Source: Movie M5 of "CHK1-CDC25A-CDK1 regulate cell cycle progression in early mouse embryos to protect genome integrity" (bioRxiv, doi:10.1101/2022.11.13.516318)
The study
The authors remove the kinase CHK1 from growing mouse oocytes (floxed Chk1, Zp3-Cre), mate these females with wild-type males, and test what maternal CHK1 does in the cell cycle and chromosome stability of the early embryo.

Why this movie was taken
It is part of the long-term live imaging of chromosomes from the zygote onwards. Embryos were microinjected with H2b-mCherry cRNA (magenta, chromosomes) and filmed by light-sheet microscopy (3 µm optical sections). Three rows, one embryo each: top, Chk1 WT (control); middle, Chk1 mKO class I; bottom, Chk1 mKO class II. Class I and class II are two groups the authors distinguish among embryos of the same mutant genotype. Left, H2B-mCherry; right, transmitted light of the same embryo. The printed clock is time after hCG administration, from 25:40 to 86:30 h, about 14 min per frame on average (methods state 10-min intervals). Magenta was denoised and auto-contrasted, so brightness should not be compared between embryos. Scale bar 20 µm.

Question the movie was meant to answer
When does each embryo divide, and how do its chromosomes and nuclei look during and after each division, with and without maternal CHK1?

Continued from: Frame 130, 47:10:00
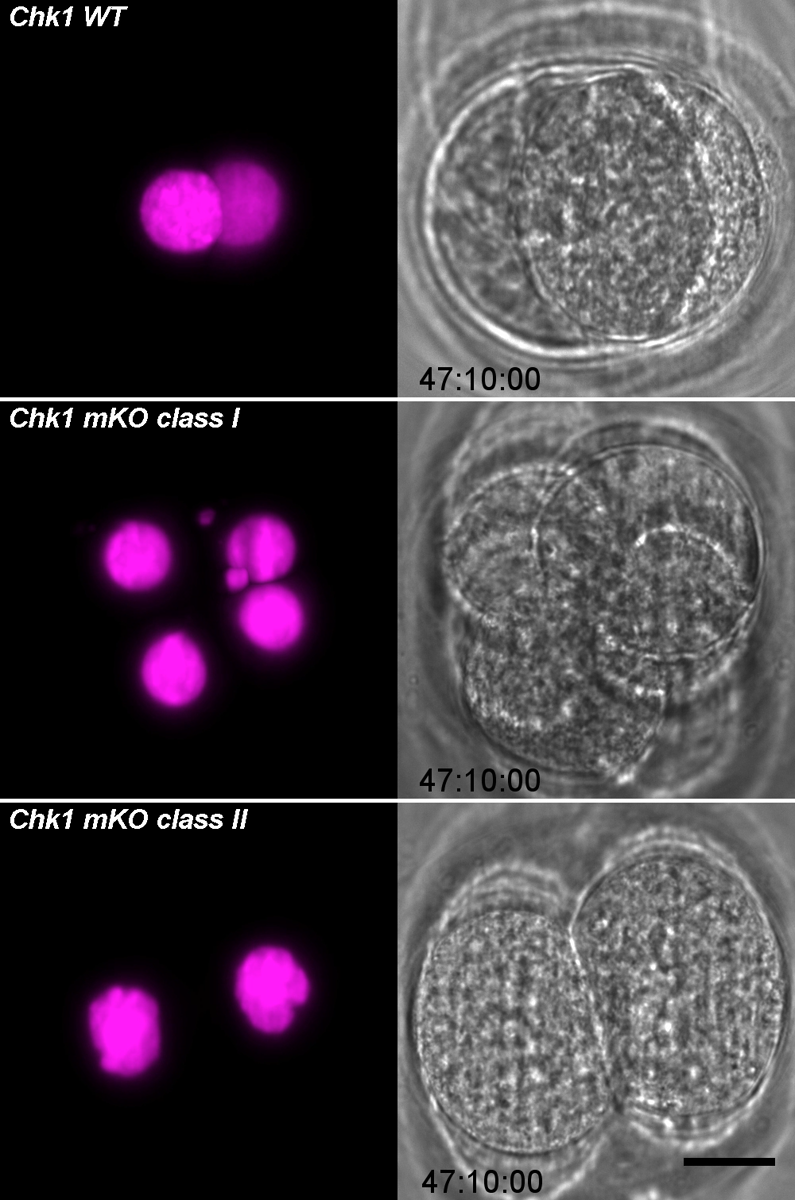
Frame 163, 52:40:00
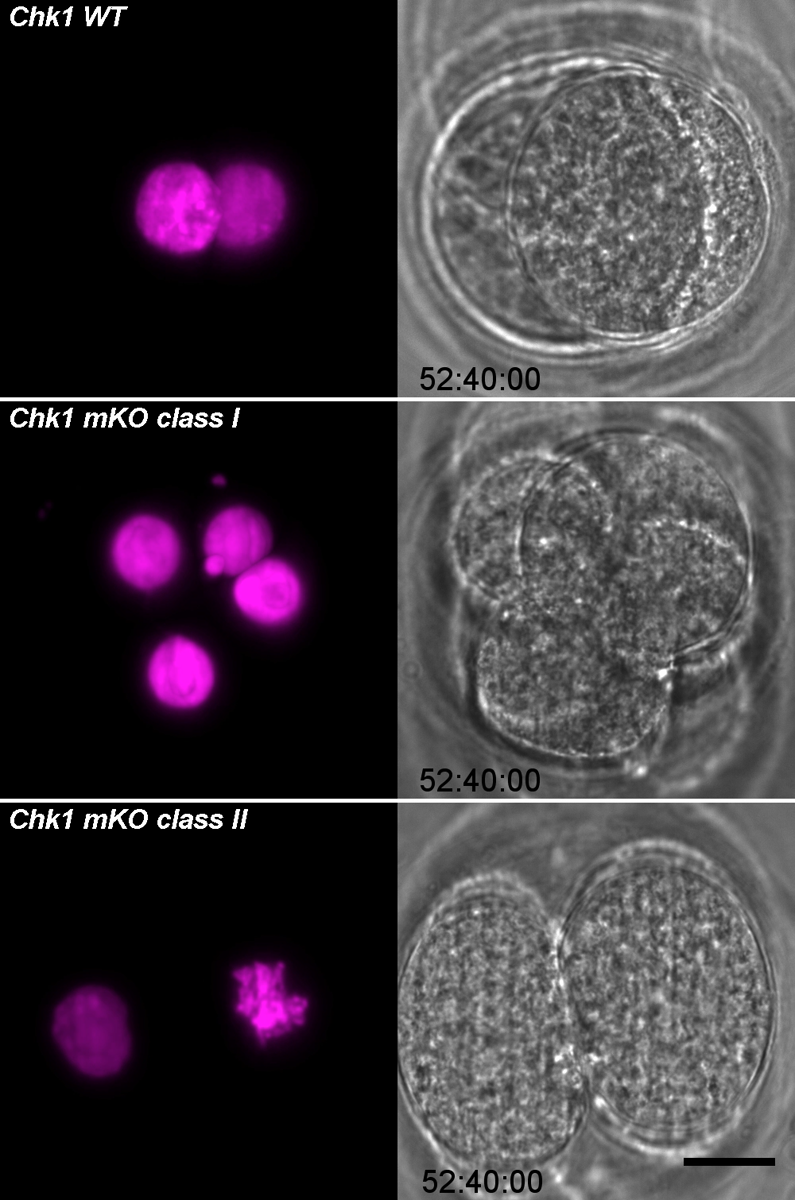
The class II embryo now enters its second mitosis in one blastomere, roughly 21–22 hours after its first and far later than class I. Its nuclei lose their lobes from about 49:00, and the one about to divide swells and rounds to about 18 µm by 50:50. The lobing was therefore reversible, which weakens the idea of a permanently damaged envelope. Its chromatin turns granular at 51:20–51:30, and by 51:40 the chromosomes are condensed. At 52:40 they form a ragged cluster with projecting arms, unsegregated and with no tidy plate. The sister remains in interphase, its dimming probably due to auto-contrast. Here CDK1 was apparently restrained long enough for a near-normal G2, perhaps by embryonic CHK1 or other controls.

The control has not divided; its nearer nucleus reaches about 19 µm and its chromatin becomes patchier, without condensed chromosomes, as expected late in a long G2.

The class I cells stay in interphase, now about 14 hours. From about 49:00 to 52:20 a faint chromatin thread, about 6 µm long, rises from the peaked nucleus toward its sister nucleus. Sisters of the faulty division are thus probably still joined by a residual bridge, or were until recently. Both micronuclei persist, the smaller drifting around the periphery of one nucleus. Arrest or a very long cycle remain possible.

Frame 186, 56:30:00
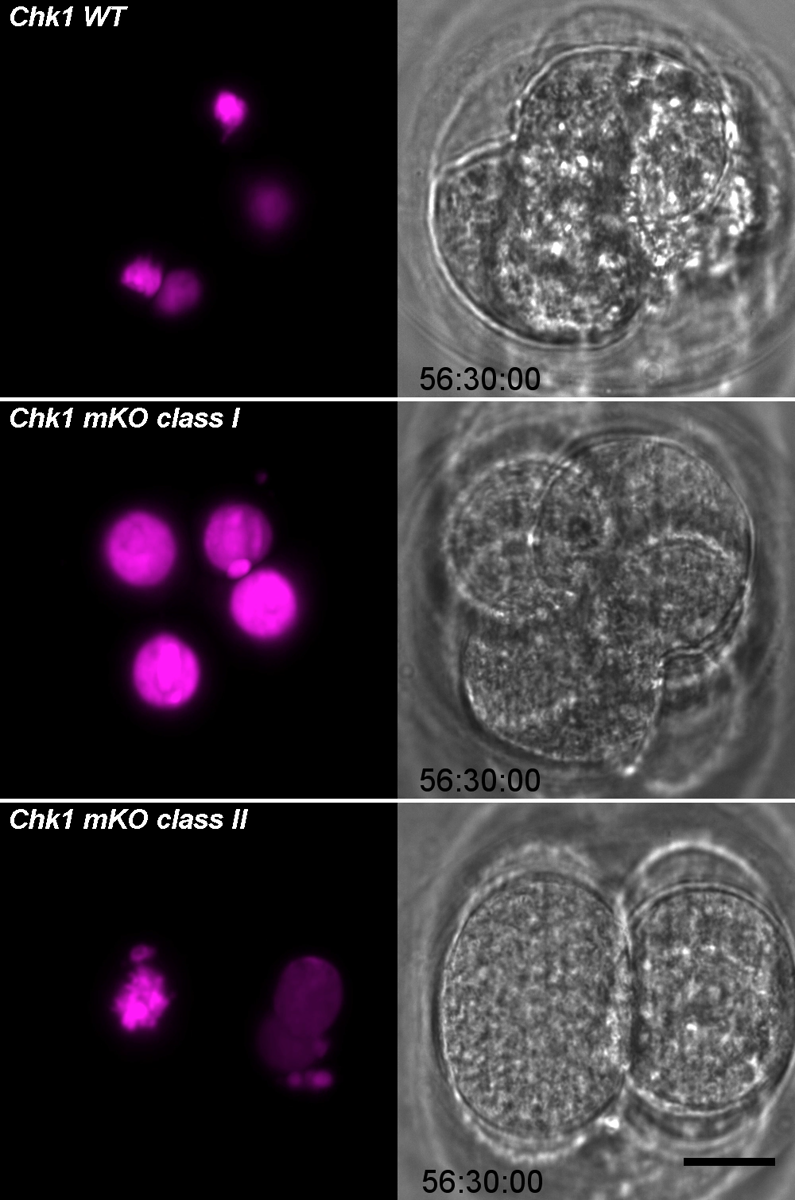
The control now makes its second division, and class II also proves to segregate chromosomes poorly. The control nuclei are intact through 55:30, both cells show condensed chromosomes by 55:40–55:50, anaphase begins in one cell at 56:20, and four compact sets exist at 56:30 with no clear laggard. Its two-cell interphase therefore lasted about 24 hours.

In class II, the first blastomere remains in mitosis through 53:20 and exits at 53:30–53:40. It is rebuilding nuclei by 54:00, and by 54:40 two overlapping large nuclei are accompanied by several small chromatin bodies, probably micronuclei formed around lagging chromosomes or fragments. Its sister's chromatin is granular at 54:30 and gathered by 54:40; it remains in mitosis at 56:30, with chromatin off the main mass. Both mitoses exceed 100 minutes, against about 40–50 in the control, probably because unattached chromosomes keep the spindle checkpoint active. A near-normal G2 therefore did not ensure clean segregation; earlier unrepaired damage or a spindle fault could explain this.

Class I stays in interphase, now about 18 hours, in arrest or in an unusually long cycle.

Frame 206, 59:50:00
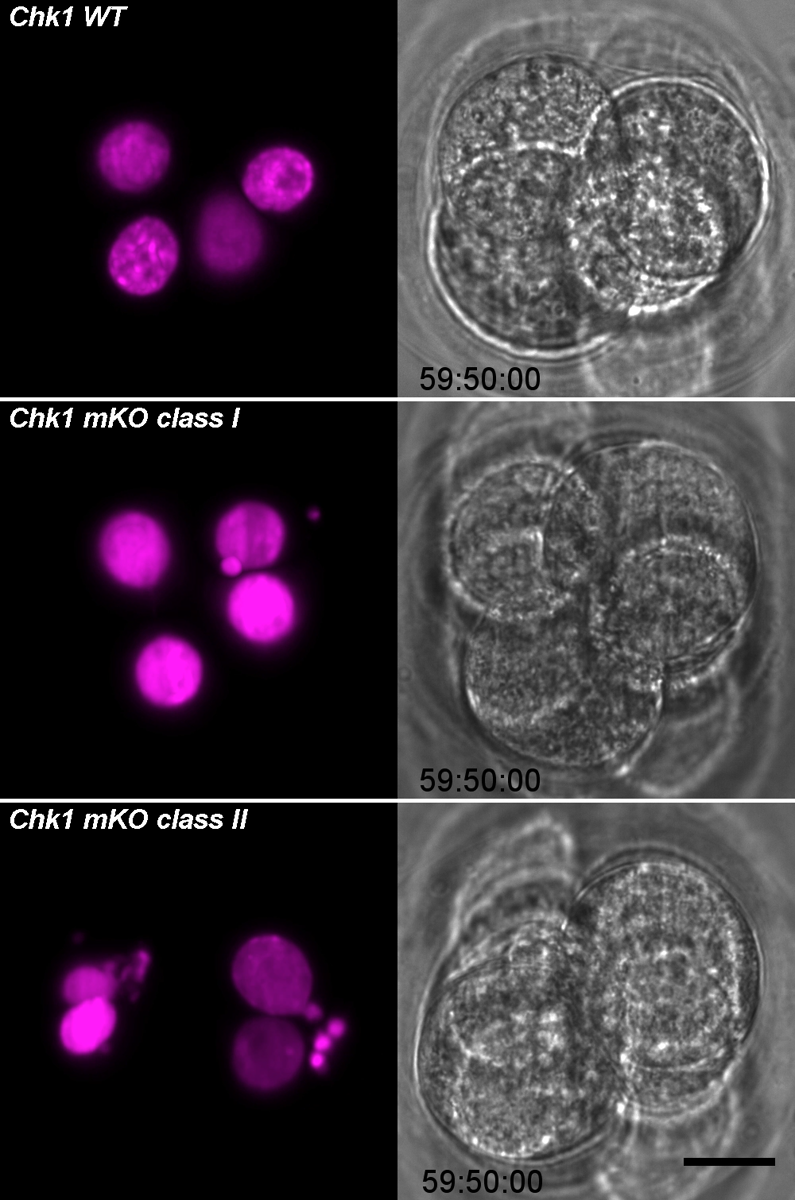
The remaining dividing cell of the class II embryo is held in mitosis for nearly five hours, and then exits with badly partitioned chromatin. Condensed since 54:30–54:40, its chromosomes stay in a ragged cluster with outlying pieces through 59:20, without a stable tidy plate. At 59:30 the cluster breaks up: two groups draw apart while a beaded string of chromatin strays to one side, off the axis between them. By 59:50 the two groups are smooth, unequally bright masses lying together, trailed by scattered fragments. The spindle checkpoint probably prolonged this mitosis by sensing unattached chromosomes. CHK1 inhibition weakens that checkpoint in mouse embryos at first cleavage (PMC7574881), so the long delay suggests it still works here, perhaps with embryonic CHK1. Whether it was finally satisfied or slipped is unclear, as is whether the cell completed cytokinesis. Its sister's progeny nuclei have enlarged; one bears a small bud, beside a chain of three or four micronuclei.

The control, by contrast, rebuilds four round nuclei by 57:00. They swell to about 15–16 µm, and by 58:10 the clearer ones show bright chromatin foci, probably clustered heterochromatin, with no resolved micronucleus.

Class I remains in interphase, now for over 21 hours. The larger micronucleus stays beside a main nucleus, and the smaller has drifted steadily away from it.

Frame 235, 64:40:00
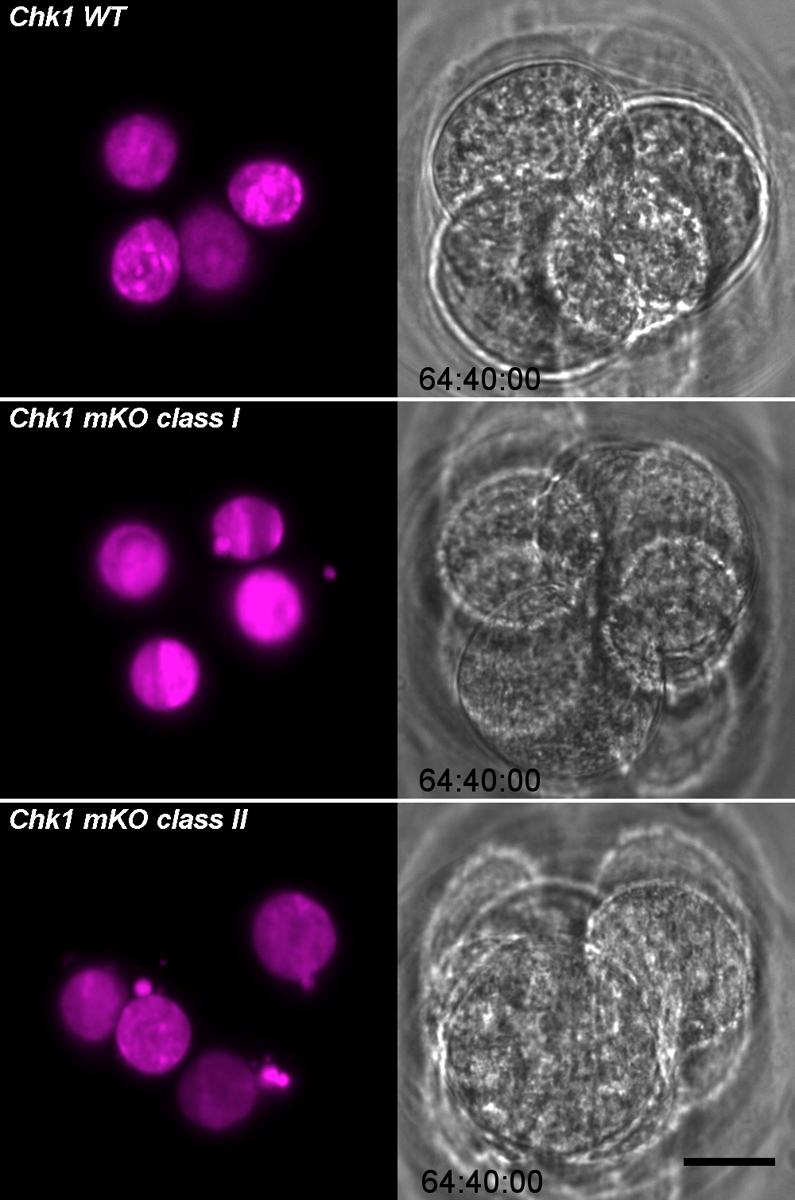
The last dividing cell of the class II embryo has left its prolonged mitosis and returned to interphase. Its chromatin is a patchy, apparently single mass at 60:40, probably two overlapping sets, and forms two round nuclei by 61:30. They persist at about 15–17 µm with one clear micronucleus of about 4 µm and a few specks. Most scattered chromatin was probably absorbed into nuclei, and the rest enclosed separately. The nuclei still lie side by side, so cytokinesis remains unproven.

Its sister's two progeny nuclei move apart after 61:30, supporting completed cytokinesis there. A micronucleus cluster follows one nucleus and becomes more compact by 64:40, through crowding, overlap or fusion, while the other nucleus keeps its small bud. Missegregated chromatin therefore appears unequally shared, making aneuploidy likely.

The control stays in four-cell interphase, its foci becoming less distinct in some nuclei. Class I has not divided for about 26 hours, longer than the control's whole two-cell interphase, and its micronuclei persist. Such a stay could be lasting arrest or a checkpoint delay that individual cells may yet overcome.

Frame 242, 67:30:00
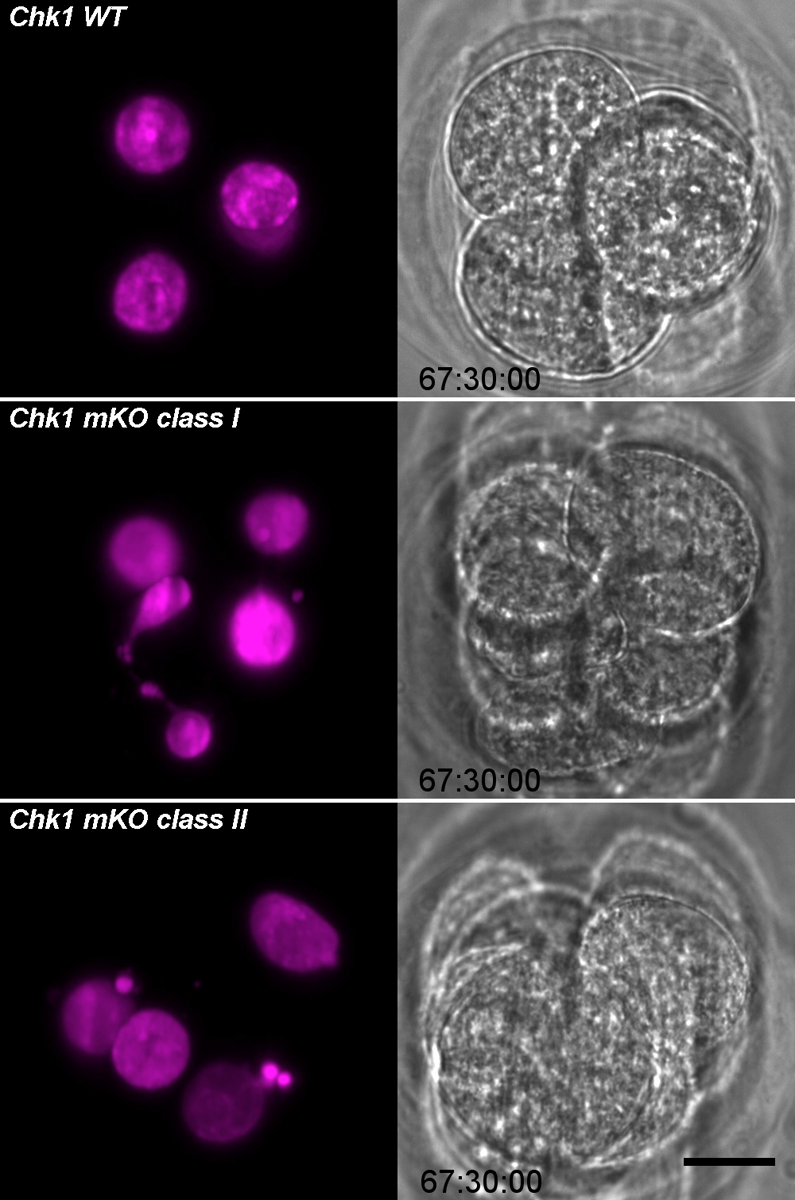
One class I cell re-enters mitosis after roughly 26 hours in interphase and again segregates its chromatin badly, while its three neighbours remain in interphase. Its nucleus becomes misshapen at 65:00, with a small tail on the side facing the sister nucleus to which a chromatin thread ran at about 49:00–52:20. Granular condensed chromatin with an outlying piece at that same spot appears by 65:10–65:20. At 66:30 a continuous bar about 40 µm long lies along the axis on which two smaller nuclei sit at 67:30, so it is probably anaphase chromatin stretched between the poles rather than an edge-on plate. The new nuclei taper toward each other through thin threads and beads, as expected of a thinning or broken bridge. New cell outlines suggest cleavage. Linked, under-replicated or rearranged chromosomes carried over from the earlier faulty division could explain this, and a spindle fault remains possible.

The control stays in four-cell interphase, about 11 hours after anaphase. Class II also does not divide; its budded nucleus becomes oval, and its micronucleus cluster now resolves into two main bodies.

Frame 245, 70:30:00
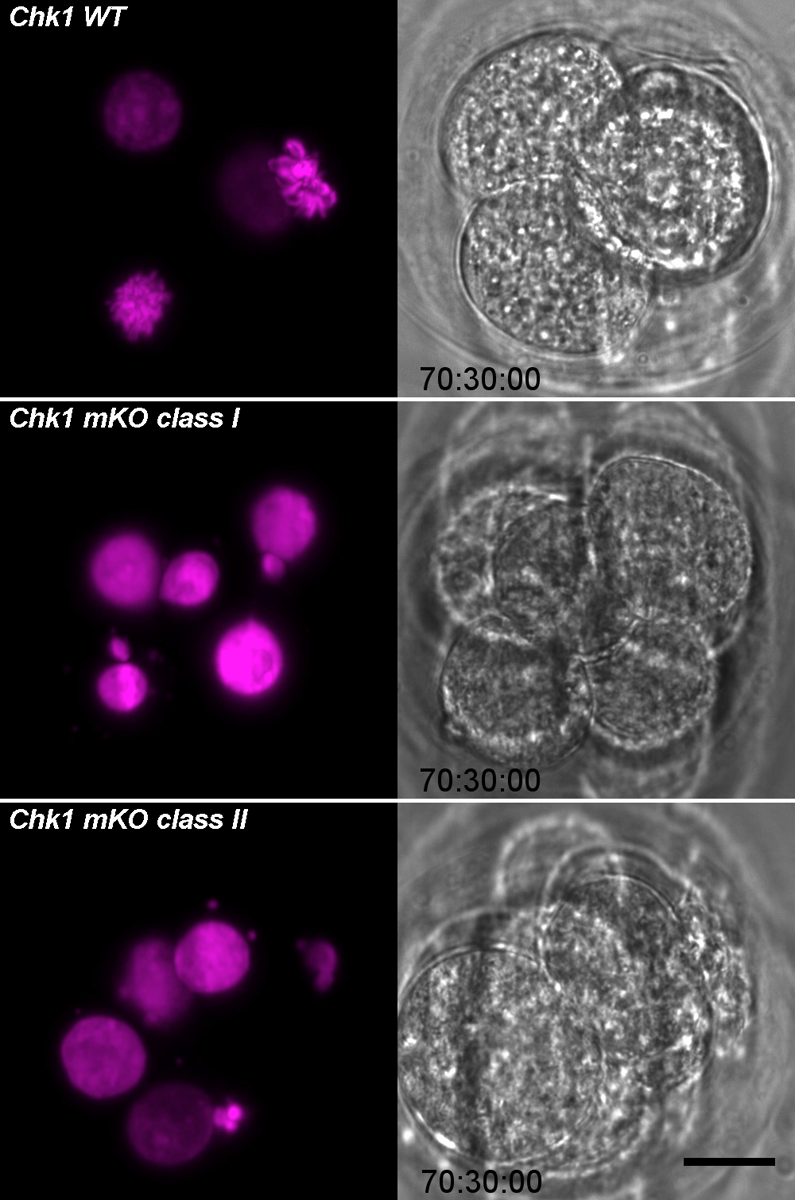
The control starts its third division about 14 hours after its second anaphase, a plausible four-cell cycle length. Two blastomeres have condensed, compact rosette-like chromosome clusters by 70:30, probably prometaphase, while the other two nuclei remain in interphase; such asynchrony is normal.

The class II cell with the budded nucleus enters mitosis at a similar time: granular, condensing chromatin appears by 68:30, about 15 hours after its last exit. At 69:30 its chromosomes form bright clumps trailed by many scattered pieces. By 70:30 these have gone, and a small crescent-shaped nucleus lies where the scattered pieces were, so partitioning was faulty. A round nucleus of about 16 µm lies near where the clumps were, and beside it a larger irregular mass, blurred and probably deeper, whose state cannot be judged. One of the two is probably the crescent's sister, and the other belongs to a neighbouring cell, but the embryo's movement obscures which. Earlier micronuclei or broken chromosomes probably contributed. Nearby ragged cytoplasm may indicate fragmentation.

In class I, the bridge breaks or thins out of view by 69:30 and both daughter nuclei round up, one leaving an elongated micronucleus beside it. The other cells do not divide.

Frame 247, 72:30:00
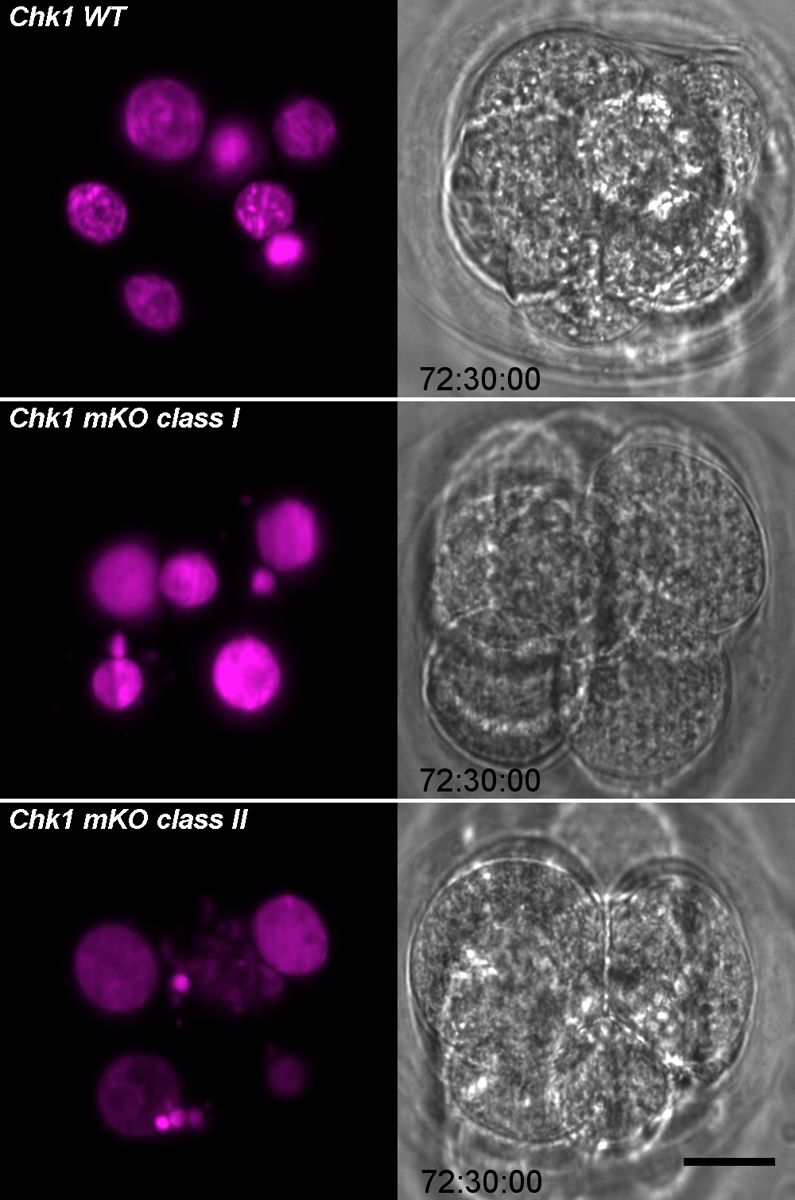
The control embryo is completing its third round of division cell by cell, and its chromosomes partition cleanly. By 71:30 the two condensed clusters have given four rounded nuclei with bright foci. By 72:30 a third blastomere has formed two compact sets, probably telophase, while one large nucleus stays in interphase. The embryo therefore has seven chromatin sets, with no resolved micronucleus.

In class II, the blurred mass now comes into view as many separate rods and patches at 71:30, which spread from about 20 to 27 µm and dim by 72:30. Two readings fit. A second cell may have entered a disordered mitosis: the rods look like condensed chromosomes, and the mass lies beside the single micronucleus that accompanied the last-dividing pair. Or the crescent nucleus's sister may have failed to reassemble and be rebuilding as many small bodies. Dimming could reflect decondensation, depth or degeneration. The crescent nucleus rounds up but stays small, consistent with unequal chromatin inheritance.

Class I stays in interphase, keeping its micronuclei.

